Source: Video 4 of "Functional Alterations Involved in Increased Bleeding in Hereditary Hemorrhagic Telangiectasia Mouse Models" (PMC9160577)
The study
The authors use mice with one working copy of endoglin (Eng+/-, HHT-1 model) or Alk1 (Alk1+/-, HHT-2 model), with wild-type littermates, and examine the successive steps that stop bleeding, including how platelets attach to endothelium.

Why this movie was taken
It belongs to the microfluidic adhesion assays, in the pair (Videos 3 and 4) on Alk1 endothelium. Judging by file order this is probably the Alk1+/- monolayer, with Video 3 the Alk1+/+ control, but no caption or label confirms the genotype. Channels were coated with primary mouse lung endothelial cells. Washed human platelets stained with calcein (green) were perfused in and left for 10 min without flow in the presence of CXCL12, an integrin activator; flow at 2 dynes/cm2 was then applied for 2 min. The endothelial cells carry no fluorescent label. Single panel, fluorescence microscope. The printed clock runs from 0:14:45 to 0:16:40, about 1 s per distinct frame. No scale bar is visible in the frames shown.

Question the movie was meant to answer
How do platelets on this endothelial monolayer behave when flow is applied, and does endothelial Alk1 level make a difference?

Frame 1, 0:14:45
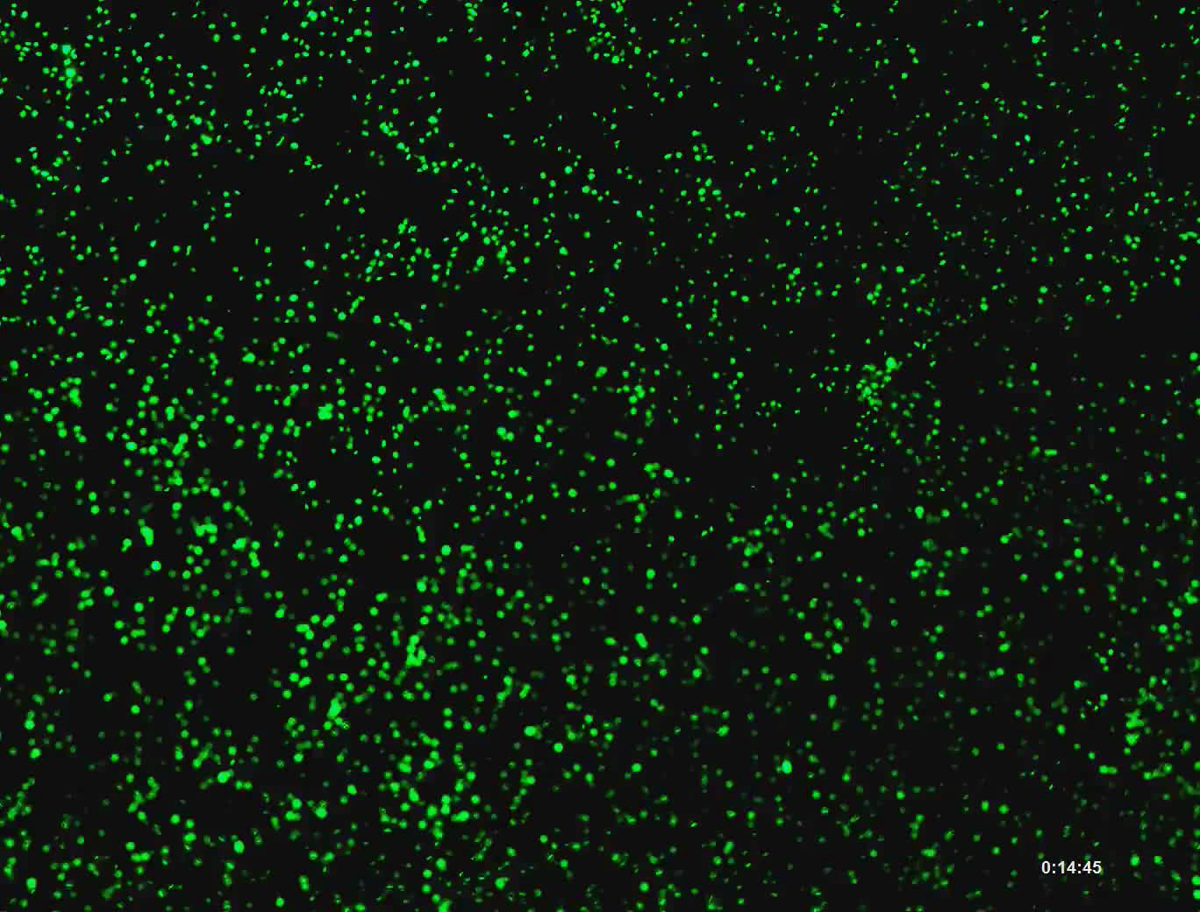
Human platelets are lying on a monolayer of mouse lung endothelial cells, which is unlabelled and so unseen beneath them. Live platelets convert calcein to its fluorescent form and retain it, so each dot is an intact platelet or a small group. Healthy endothelium normally keeps platelets off by releasing nitric oxide and prostacyclin and by hiding the matrix. Here CXCL12, acting through its receptor CXCR4, is meant to shift integrins toward their high-affinity state, so that platelets can grip ligands on the endothelial surface. Alk1, an endothelial receptor for BMP9 and BMP10, could influence that grip indirectly through the genes it controls. The coming shear of 2 dynes/cm2, low by arterial standards, will test which contacts bear load.

At this moment the platelets appear settled after the static incubation: they are densely but unevenly scattered, mostly single, with a few small clusters and no large aggregates. That argues against widespread platelet-to-platelet aggregation. The patchiness may reflect differences between endothelial cells or simply uneven settling. Dots look larger and softer in the lower part, probably from focus, so their size does not indicate spreading. No long flow streaks are evident, but one frame cannot separate bound platelets from those merely resting by gravity; flow will.

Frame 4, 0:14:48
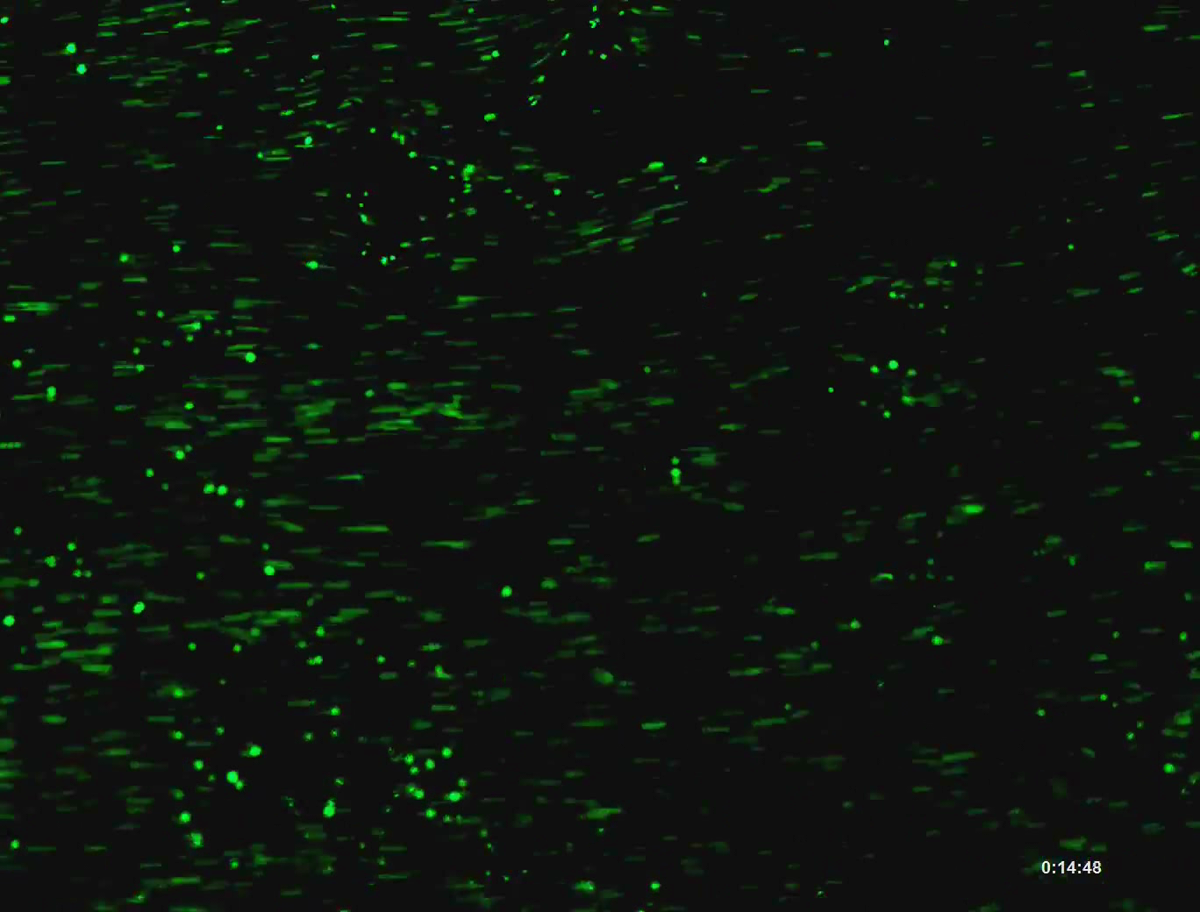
Flow has begun, and it is separating platelets that were merely resting on the endothelium from those that hold on. Platelets stay put for about the first second, begin to smear at 0:14:47, and by 0:14:48 only about one in twenty is still where it lay, while most move fast enough to draw streaks within one exposure. Few of the settled platelets had formed contacts able to bear load. The streaks are dimmer because each moving platelet's calcein light is spread along its path, not because it lost dye.

A minority remain round and sharp, including members of the small cluster right of centre. These are probably held by activated αIIbβ3 gripping RGD-bearing ligands. On human aortic endothelium in the same kind of assay, silencing endoglin removed about 70% of the platelets that resisted flow with CXCL12, and VWF released by cultured endothelium was another candidate (PMC5843676). Nothing here identifies the receptor. Holdouts are grouped, which hints at stickier endothelial patches or exposed matrix. Locally tilted streaks suggest flow bending around surface relief. Lasting adhesion, and any Alk1 effect, cannot be judged yet.

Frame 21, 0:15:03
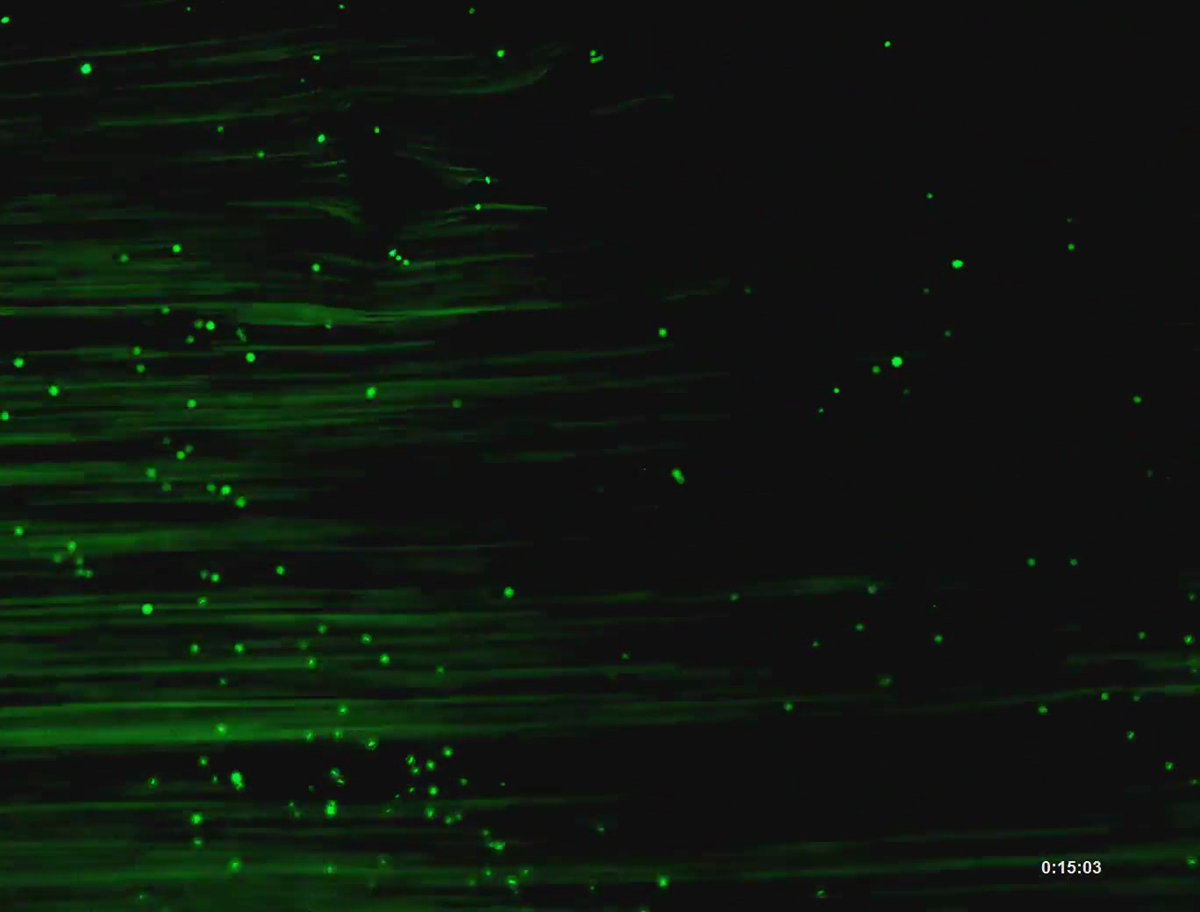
Flow is now selecting the platelets with load-bearing bonds. Detachment was almost complete within the first two seconds; the streaks that continue are platelets released upstream and passing through, and they lengthen as the fluid speeds up. A large smeared body also sweeps over the gap at 0:14:52, probably a loose clump. By 0:14:55 about 160 platelets are stationary, roughly 6% of those that had settled. Losses then become few, and many keep the same positions to 0:15:03, including the lower group, so their contacts outlast sustained shear. This fits integrin-mediated firm adhesion, although the receptors remain unidentified.

Some bonds give slightly. One bright platelet in the left half creeps about one body width along the flow axis while its neighbours stay fixed, probably as rear bonds break and new ones form. The small central cluster tilts but holds, and a few platelets retained until 0:15:00 have gone. Passing platelets rarely join, although a pair just below the gap becomes a triplet by 0:14:57, and no large aggregate builds.

Streaks still bend around the gap, supporting surface relief. Most round platelets near it have left, so some earlier "holdouts" there were probably slow-moving in sheltered fluid rather than bound. No Alk1 effect can be inferred without the control.

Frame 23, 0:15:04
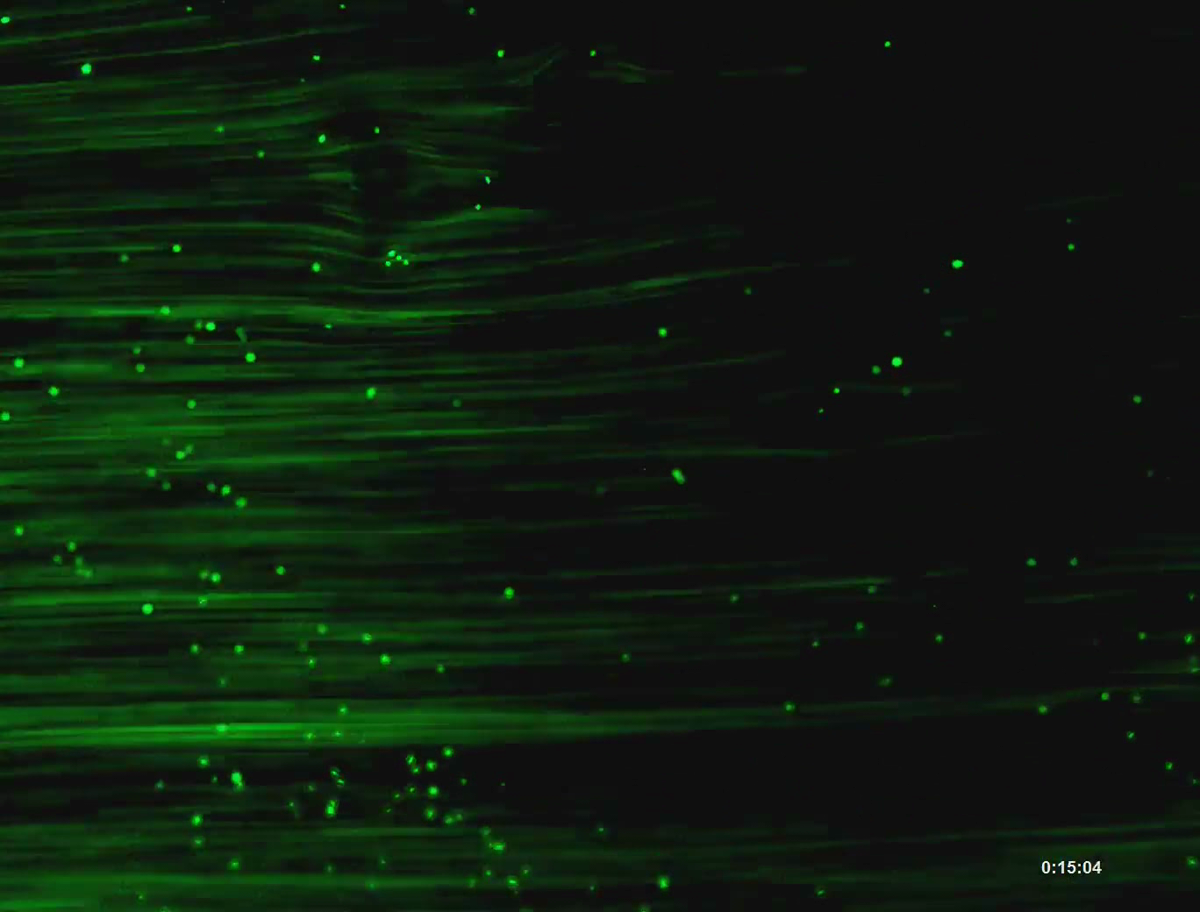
A fresh wave of platelets is sweeping over the endothelium, while those already attached hold on. Within one second the calcein streaks become denser and reach farther across the field, probably because platelets released elsewhere, or still in the perfusate, are arriving. Almost every round platelet in the left and lower groups keeps its place, so their bonds withstand the drag and the extra traffic.

The visible turnover is of visitors rather than residents. The second member of the pair near the upper edge and a lone platelet in the upper right are both gone, but neither was there a second before it was seen at 0:15:03; each was a brief stop, probably on too few bonds, and the long-held partner near the edge stays. The small triplet beside the deflected streaks now shows a fourth dot, perhaps a platelet captured in slowed fluid, but it must persist to count as adhesion.

Streaks now part and rejoin around the gap, strengthening the case for an obstacle there, perhaps a raised cell or debris.

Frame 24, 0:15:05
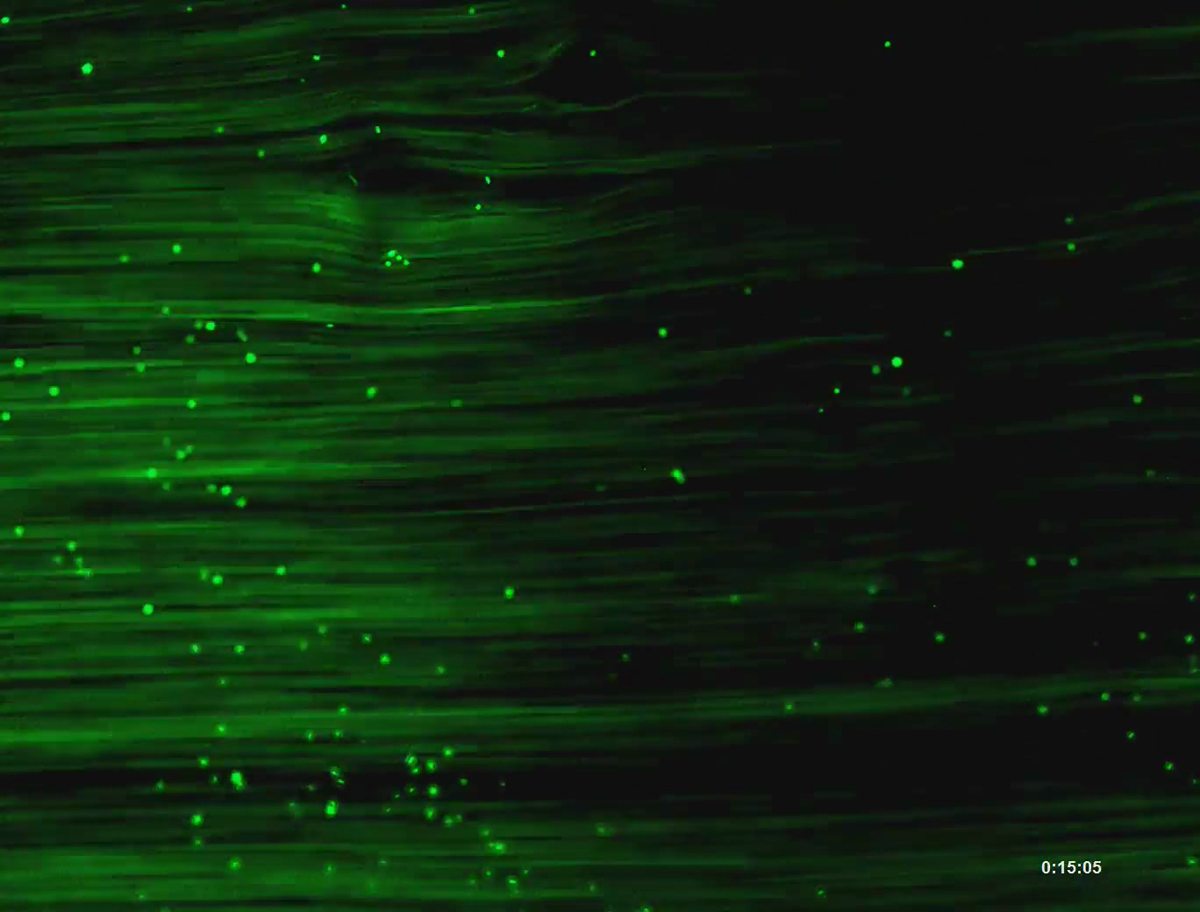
The wave of free platelets keeps spreading over the endothelium, yet hardly any of them join the attached population. Calcein streaks now fill most of the left half and extend thinly into the right, and this advancing front suggests flow from left to right. Despite the greater traffic, I see no clear new stationary platelet. A passing platelet probably has too little contact time to form enough integrin bonds, unlike those that rested through the static incubation.

Nearly all attached platelets keep their positions. The exceptions are scattered: a bright platelet near the lower edge, one in the lower left group and a faint one in the upper right have gone, probably as their last bonds failed. The fourth dot in the small cluster persists, which modestly favours capture, though one second is short.

The denser traffic also outlines a second obstacle near the upper edge, where streaks part around a platelet-poor pocket containing one stationary platelet. Sheltered fluid may help retain it.

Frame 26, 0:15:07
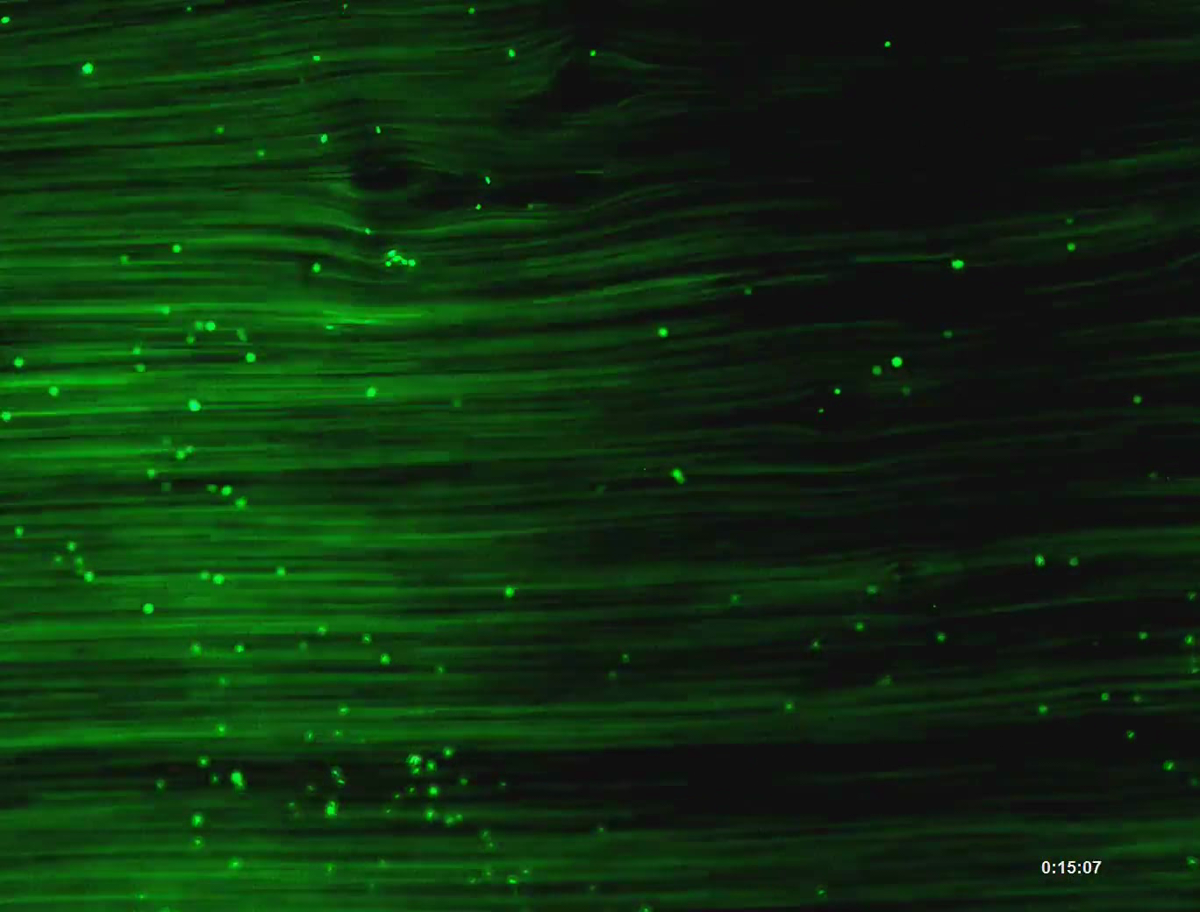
A few passing platelets are now being captured, although most still sweep by. The small cluster below the deflected streaks keeps its fourth member and gains another dot on its downstream side, probably by platelet-to-platelet bonds or capture in slowed fluid. One attached platelet in the left group abruptly becomes larger and brighter, as if another had joined it, and new dots lodge beside the main obstacle and at the edge of the lower-left group, where they persist for about a second. My earlier suggestion that passing platelets lack time to bond was therefore too strong: capture is rare but possible, especially beside obstacles or bound platelets.

Two attached platelets, one near the upper edge and one at right, creep about a body width rightward, supporting left-to-right flow and gradual bond exchange. Another stop near the left group lasts only one frame, consistent with a transient tether. A bright member of the lower group leaves, but most attached platelets stay fixed as denser streaks spread downstream.

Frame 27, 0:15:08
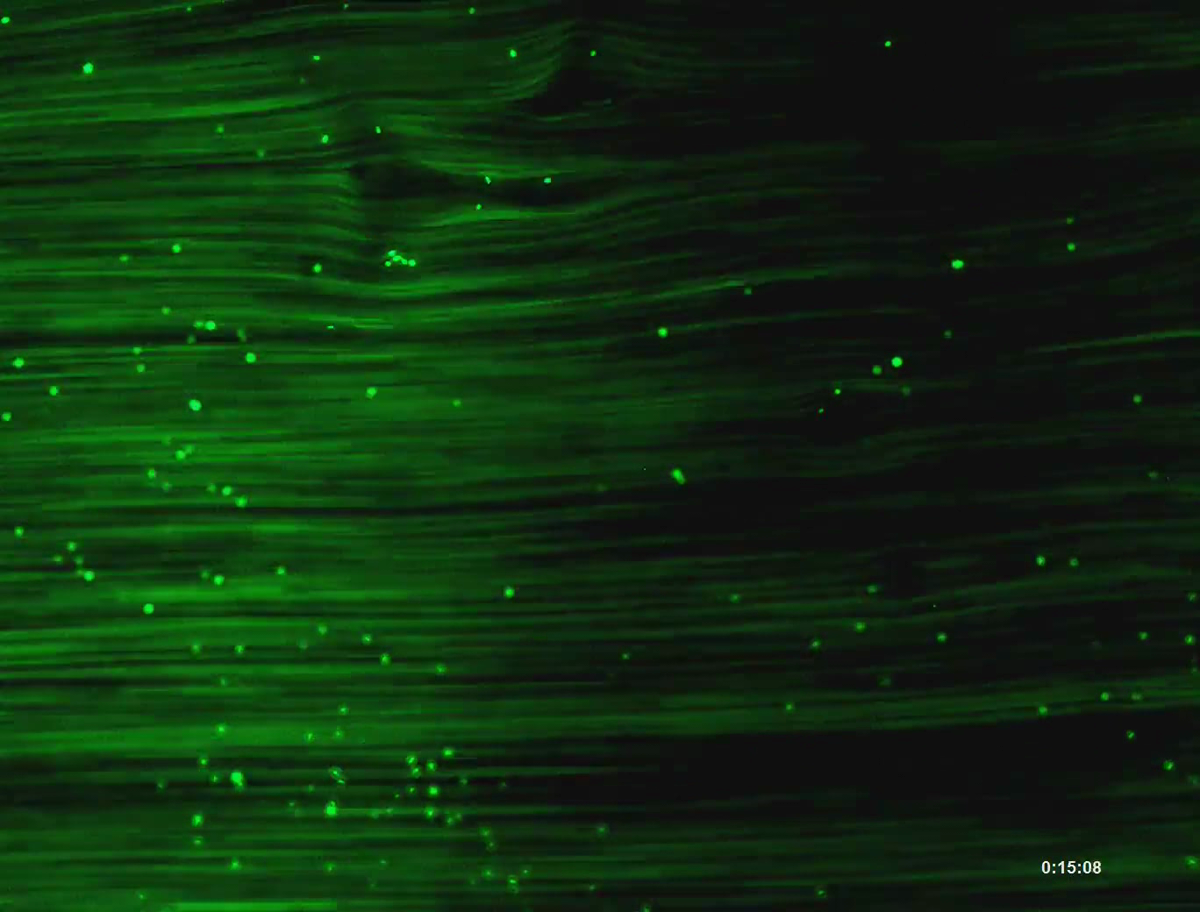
Adhesion is holding steady while captures are being sorted into brief and lasting ones. The platelet that had lodged at the edge of the main obstacle is gone, as is a faint one in its wake, so that capture was transient, probably held by too few bonds. A new bright dot has appeared farther along the same wake. It could be a fresh catch or a platelet relocated from upstream, and one frame cannot tell which.

The small cluster keeps all five members and its shape, and the platelet that abruptly brightened in the left group stays large and bright. Both support real joining, with bound platelets perhaps giving better footholds than the endothelium alone. Almost all other attached platelets are fixed; one bright spot in the lower group has dimmed, perhaps by losing a member.

Free platelets reach farther downstream, and their streaks still bend around the sheltered pocket. Net attachment has therefore barely changed despite heavy traffic.

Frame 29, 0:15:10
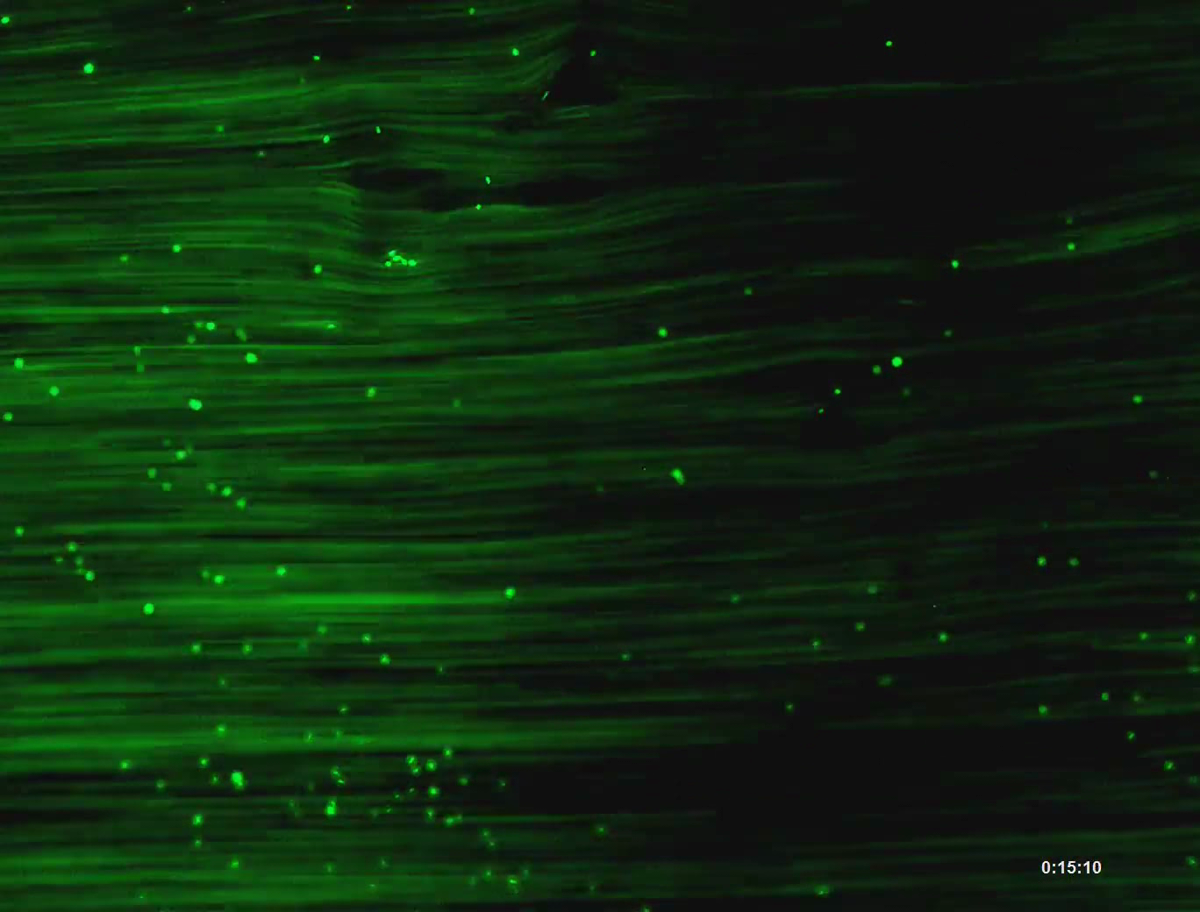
Most bonds keep bearing the load, and the few that change do so in different ways, as expected when each platelet holds by its own small number of bonds. The downstream platelet in the main obstacle's wake, probably the one I flagged as a fresh catch, is still there at 0:15:09 but gone at 0:15:10, so that capture was also brief; its two neighbours remain. The bright attached spot at right becomes smaller and dimmer in one step, probably because one platelet of a pair left. One platelet above the lower group instead slips about a body width downstream within the last second without letting go, again suggesting bond exchange.

The small cluster still has five members, strengthening the case that it captured platelets. One new dot upstream of the lower group and an oblique one at the upper pocket's edge have been present for only one frame, so they may be pausing or moving slowly. Free platelets keep streaming past with little net gain.

